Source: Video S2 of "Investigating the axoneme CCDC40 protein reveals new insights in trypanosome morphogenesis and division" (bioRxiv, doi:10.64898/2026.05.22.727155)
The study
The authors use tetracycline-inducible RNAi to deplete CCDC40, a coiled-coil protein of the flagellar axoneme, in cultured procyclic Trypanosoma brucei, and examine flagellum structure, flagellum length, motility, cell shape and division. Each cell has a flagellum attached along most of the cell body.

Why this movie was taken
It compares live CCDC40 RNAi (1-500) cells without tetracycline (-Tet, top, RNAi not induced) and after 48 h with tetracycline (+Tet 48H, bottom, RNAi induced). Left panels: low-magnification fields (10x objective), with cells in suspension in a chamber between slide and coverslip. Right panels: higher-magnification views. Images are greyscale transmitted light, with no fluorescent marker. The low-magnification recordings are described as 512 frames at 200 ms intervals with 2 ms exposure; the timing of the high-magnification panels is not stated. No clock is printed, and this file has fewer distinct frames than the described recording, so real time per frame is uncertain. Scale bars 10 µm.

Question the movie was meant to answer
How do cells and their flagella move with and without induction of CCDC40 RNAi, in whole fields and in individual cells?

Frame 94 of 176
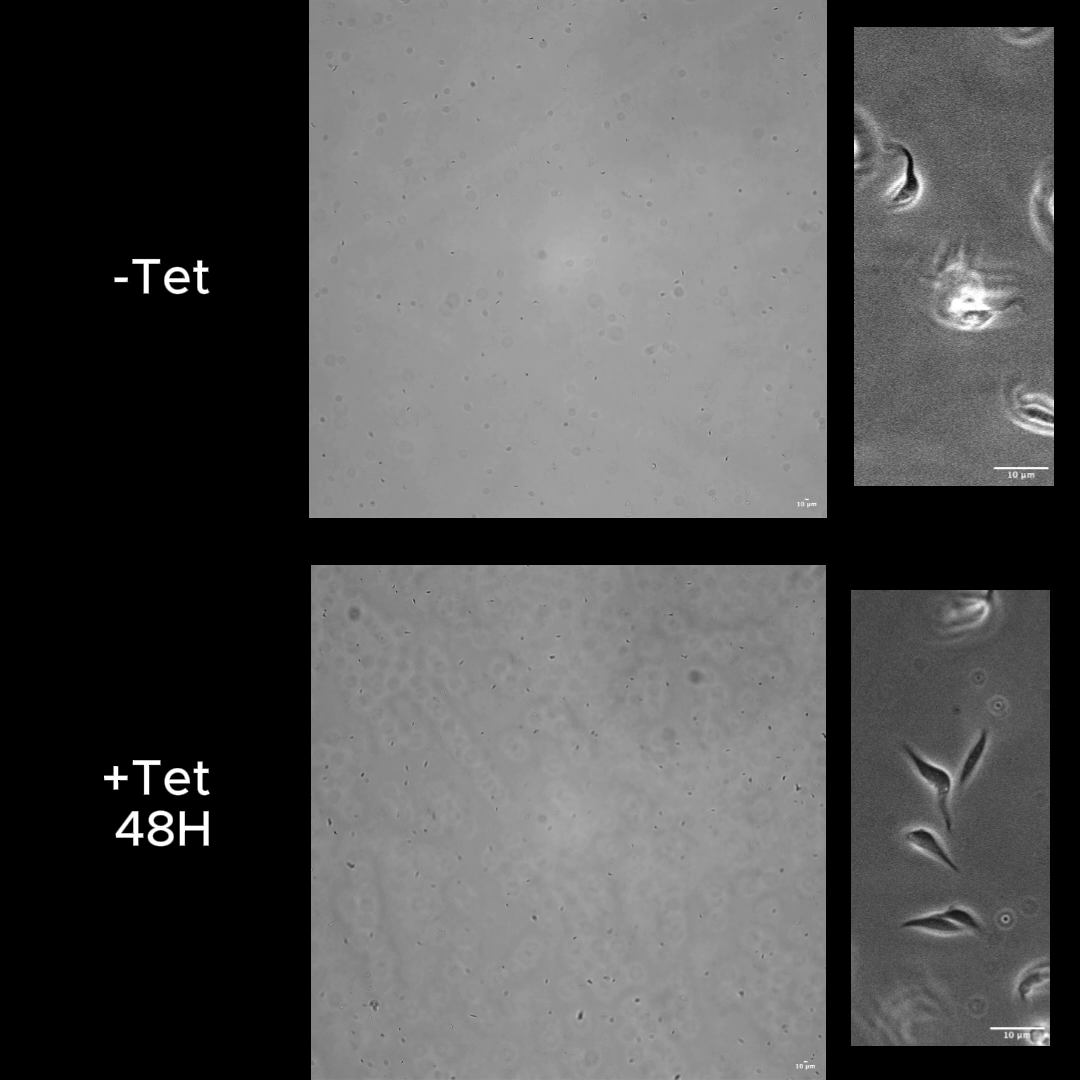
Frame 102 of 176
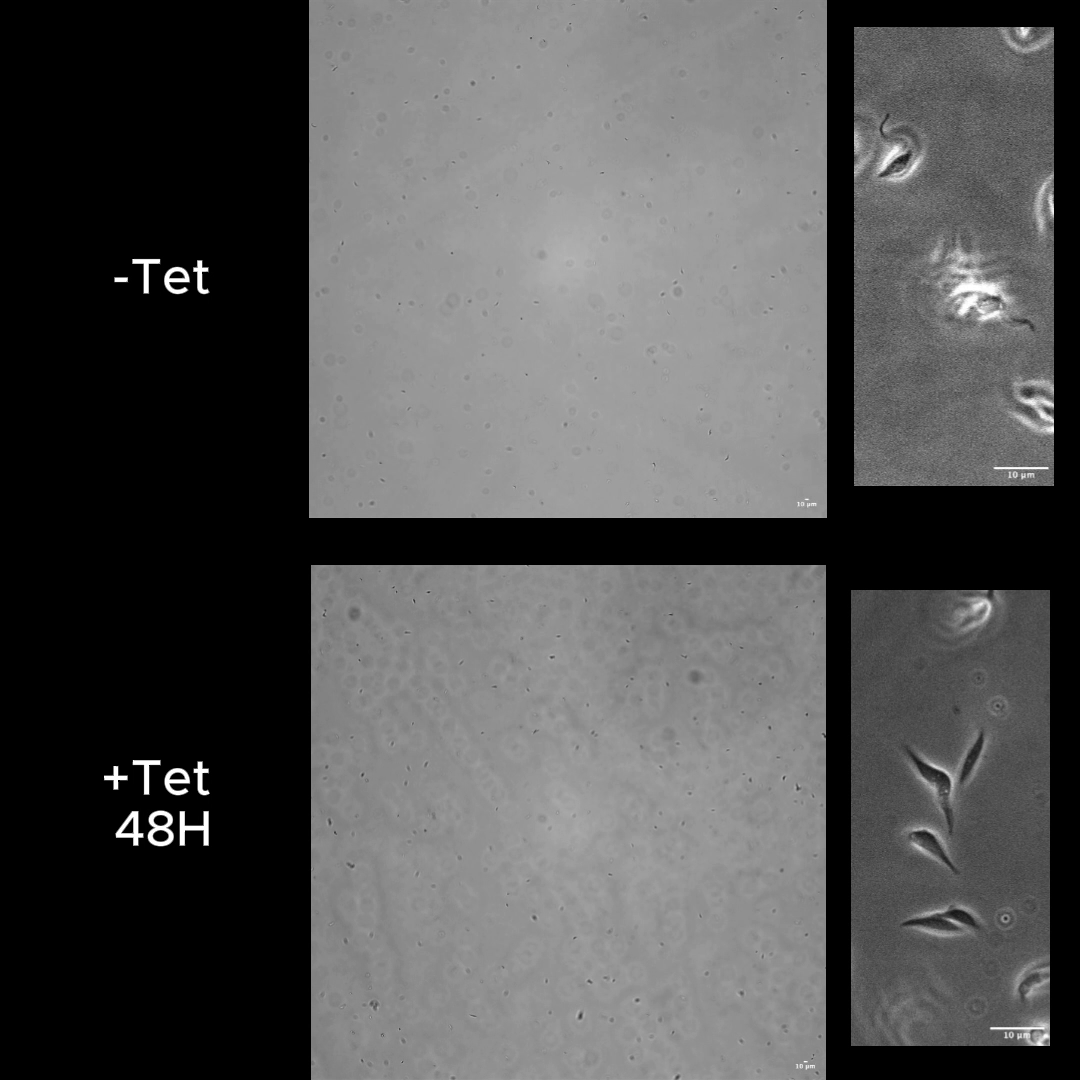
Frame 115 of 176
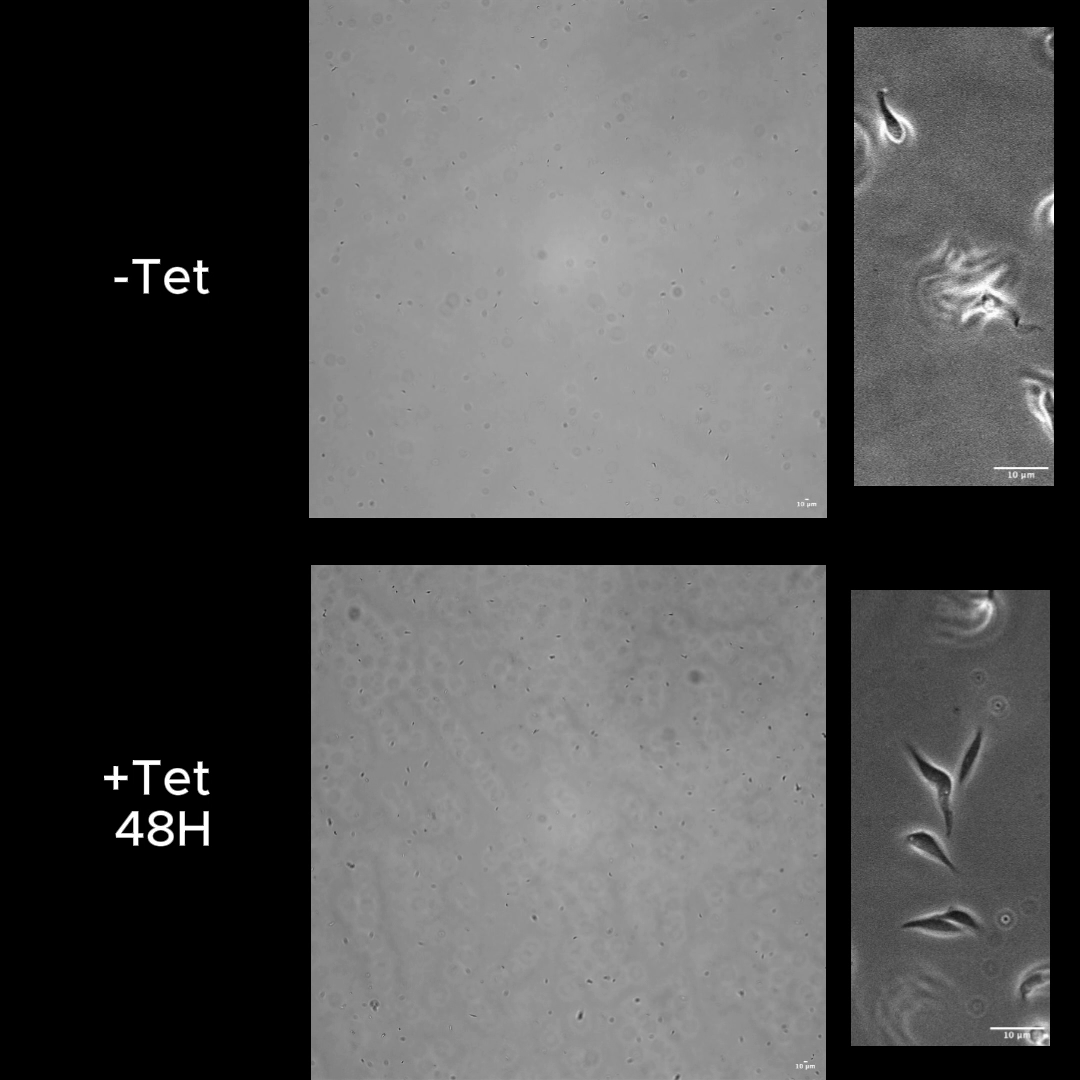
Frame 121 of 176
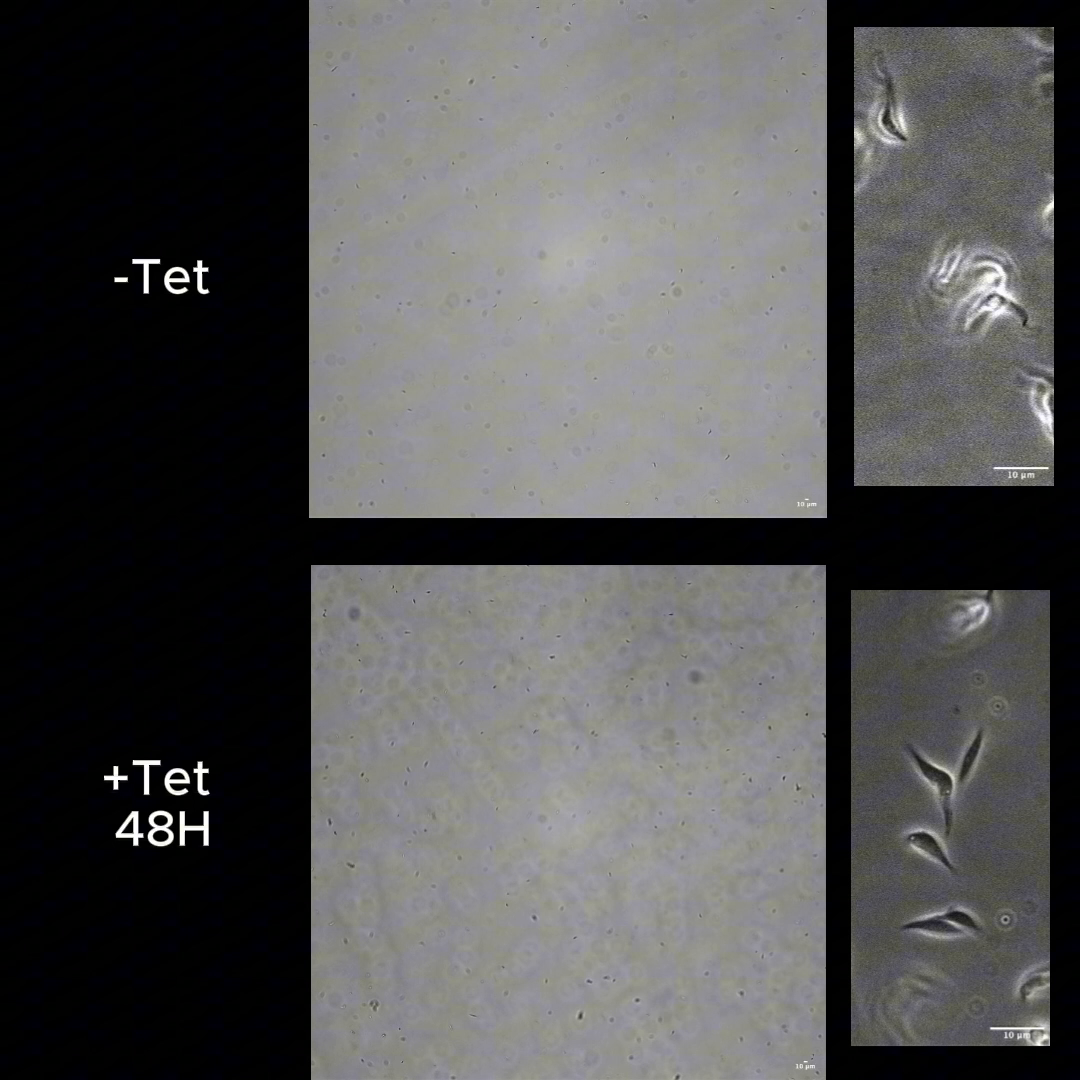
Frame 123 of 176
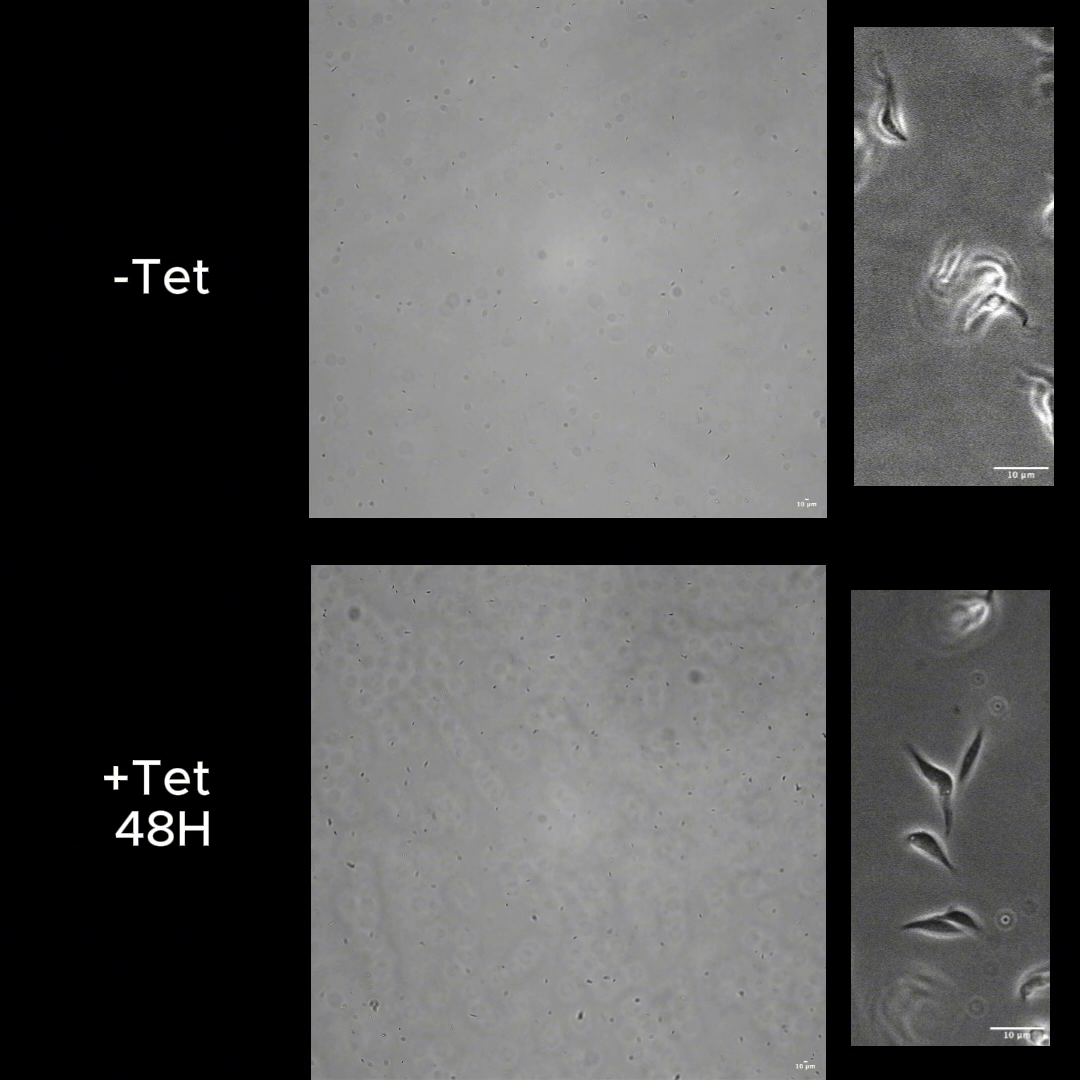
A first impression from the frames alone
Two uninduced cells stay together with thin ends pointing opposite ways: possibly daughters joined at their posteriors and pulling apart. From about frame 90 one cell's thin wavy end reaches outward from the group. By frames 145-175 that cell is a clear spindle whose rear stays against the blurred neighbour, while faint threads come out of the neighbour on the opposite side. The group shifts only several micrometres over the whole movie, whereas the single swimmer beside it covers about 70 µm. It is known that late trypanosome daughters stay joined at their posterior ends and that flagellar motility helps them separate. My inference is that strong bending without travel here could be opposed pulling by a dividing pair, which the notes left unexplained. That would be the motile counterpart of the non-separating induced bodies. Chance contact, an entangled cluster, or surface attachment would look similar. The notes treat the spindle as the original central cell, but it may instead be the blurred lower-right neighbour of frame 1 coming into focus.

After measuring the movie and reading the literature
Beating trypanosome cluster stays put; joining unproven
Whether this one group of uninduced cells is a dividing pair cannot be told from the movie: the group beats while shifting only about 5 µm as a neighbour swims about 74 µm, but it is blurred, holds at least three bodies in the images where they can be resolved, and no link between cells is seen.

Whether these cells are sisters cannot be told. The tests that would show it, a z-stack, DNA and flagellum labels, and following the group until it separates, cannot be run on one group in one clip.

Normal procyclic trypanosomes finish division slowly, the daughters staying linked near their rears while both flagella beat. The first reader proposed that a stationary, writhing uninduced group is such a pair pulling apart.

The contrast in travel is seen: the group's centre shifts about 5 µm while one neighbour swims about 74 µm. A flagellum-bearing end emerges from frame 88-93 and the cell is a clear spindle from 127-140. In 9 of 9 last images its rear lies 3.4-4.7 µm from the neighbour's nearest bright edge, and faint structure lies opposite. All this rests on 41 distinct images in 176 frames.

Against a simple pair: a third, end-on body is located in 16 of the first 19 images and a ring near the same place in three late picks, but it is not resolved in 84-135, so one fixed cell throughout is not shown. The central spindle's rear looks free in 6 of 6 early images measured, 11-17 µm from the end-on body; this counts only if it is the same cell as the late spindle, and bodies overlap in between. The gap does not lengthen (rho -0.53, p 0.14), so pulling apart is not seen.

Against a mere cluster: rear and neighbour tend to step together (rho about 0.55-0.59, n = 8, not significant and biased by the edge choice), and the bright rim between them in 8 of 9 images is almost missing in frame 176. The rim test is inconclusive, because a pale neck inside an induced body also reads near background.

I put a contact cluster at about 50% and a dividing pair with a third cell at about 35%. Adhesion, entanglement and a bridge are all untested. Small clusters are occasionally reported in uninduced cultures of another line.

The source paper does not discuss the group in the passages found; it plots confined tracks and draws opposed daughters separating. The nearest paper opened, PMC4159584, already shows live linked daughters, twisting and separation, and says that procyclics usually link posterior to side. PMC1579245 summarises rotation of wild-type sisters and mechanical rescue of paralysed mutants. The other two movies cannot test the claim. Even a positive answer would confirm known behaviour, so interest is low.

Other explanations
1. A late dividing pair with a third cell, about 35%. For: 9 of 9 rear distances short and not growing, weak joint steps, weak threads opposite, no rim in 176; the joined stage can last long (24.5 min in one published movie). Against: early rear looks free (if same cell); no bridge resolved; at least three bodies. In procyclics the usual link is the old-flagellum daughter's posterior to the SIDE of the new-flagellum daughter, posterior-to-posterior being typical of bloodstream forms; twisting with both attached at or close to posterior ends is also described.
2. One or more cells stuck to glass with unrelated neighbours beside them, about 10%. For: end-on body near one place in 16 of 19 early images. Against: the group stays together through the clip. Adhesion untested.
3. Overlap in projection without contact, about 5%. For: different focal planes and wide fringes. Against: co-location through 41 images.
Identity rival: the late spindle is the early blurred lower-right body. Not excluded; I think the original central cell more likely (about 65%) as the anterior-right orientation can be followed through 33-93, but bodies overlap there. If wrong, the early free-rear argument falls.

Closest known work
Nearest: PMC4159584 (opened): live and SEM cytokinesis in T. brucei; joined daughters, resolved bridge, twisting, then moving apart. Same: the behaviour proposed here. Differs: bridge resolved there; procyclic link typically posterior-to-side. Nothing is left as new beyond an unverified example.
PMC1579245 (opened): cites earlier work (Ralston 2006, not opened) that wild-type sisters rotate relative to one another and that agitation rescues paralysed mutants joined at posterior tips.
PMC4640498 (opened): IC138 RNAi procyclics cluster, flagella sometimes apparently entangled; small clusters occasionally in uninduced cultures. Nearest to the cluster reading.
PMC10745224 (opened): beating without progress with the posterior at a trap corner; microfabricated trap.
PMC6771564 (opened): daughter-cell differences; no such group in the passages read.

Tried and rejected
Repeated frames counted. Bodies tracked by smoothed contrast. Line profiles to the neighbour with single-swimmer rears and +Tet joins and gaps as controls: not decisive, since a pale neck in a +Tet body also reads near background and the -Tet neighbour is defocused. Gap trend: no lengthening. Step correlation: positive, not significant, biased. Fixed-position test of the end-on body: supported early only (16 of 19), failed in 84-135, so my earlier "throughout" is withdrawn. A pale streak from neighbour to rear after contrast enhancement runs parallel to defocus fringes and was not accepted as a bridge. No speed or beat frequency, since the interval is not stated.

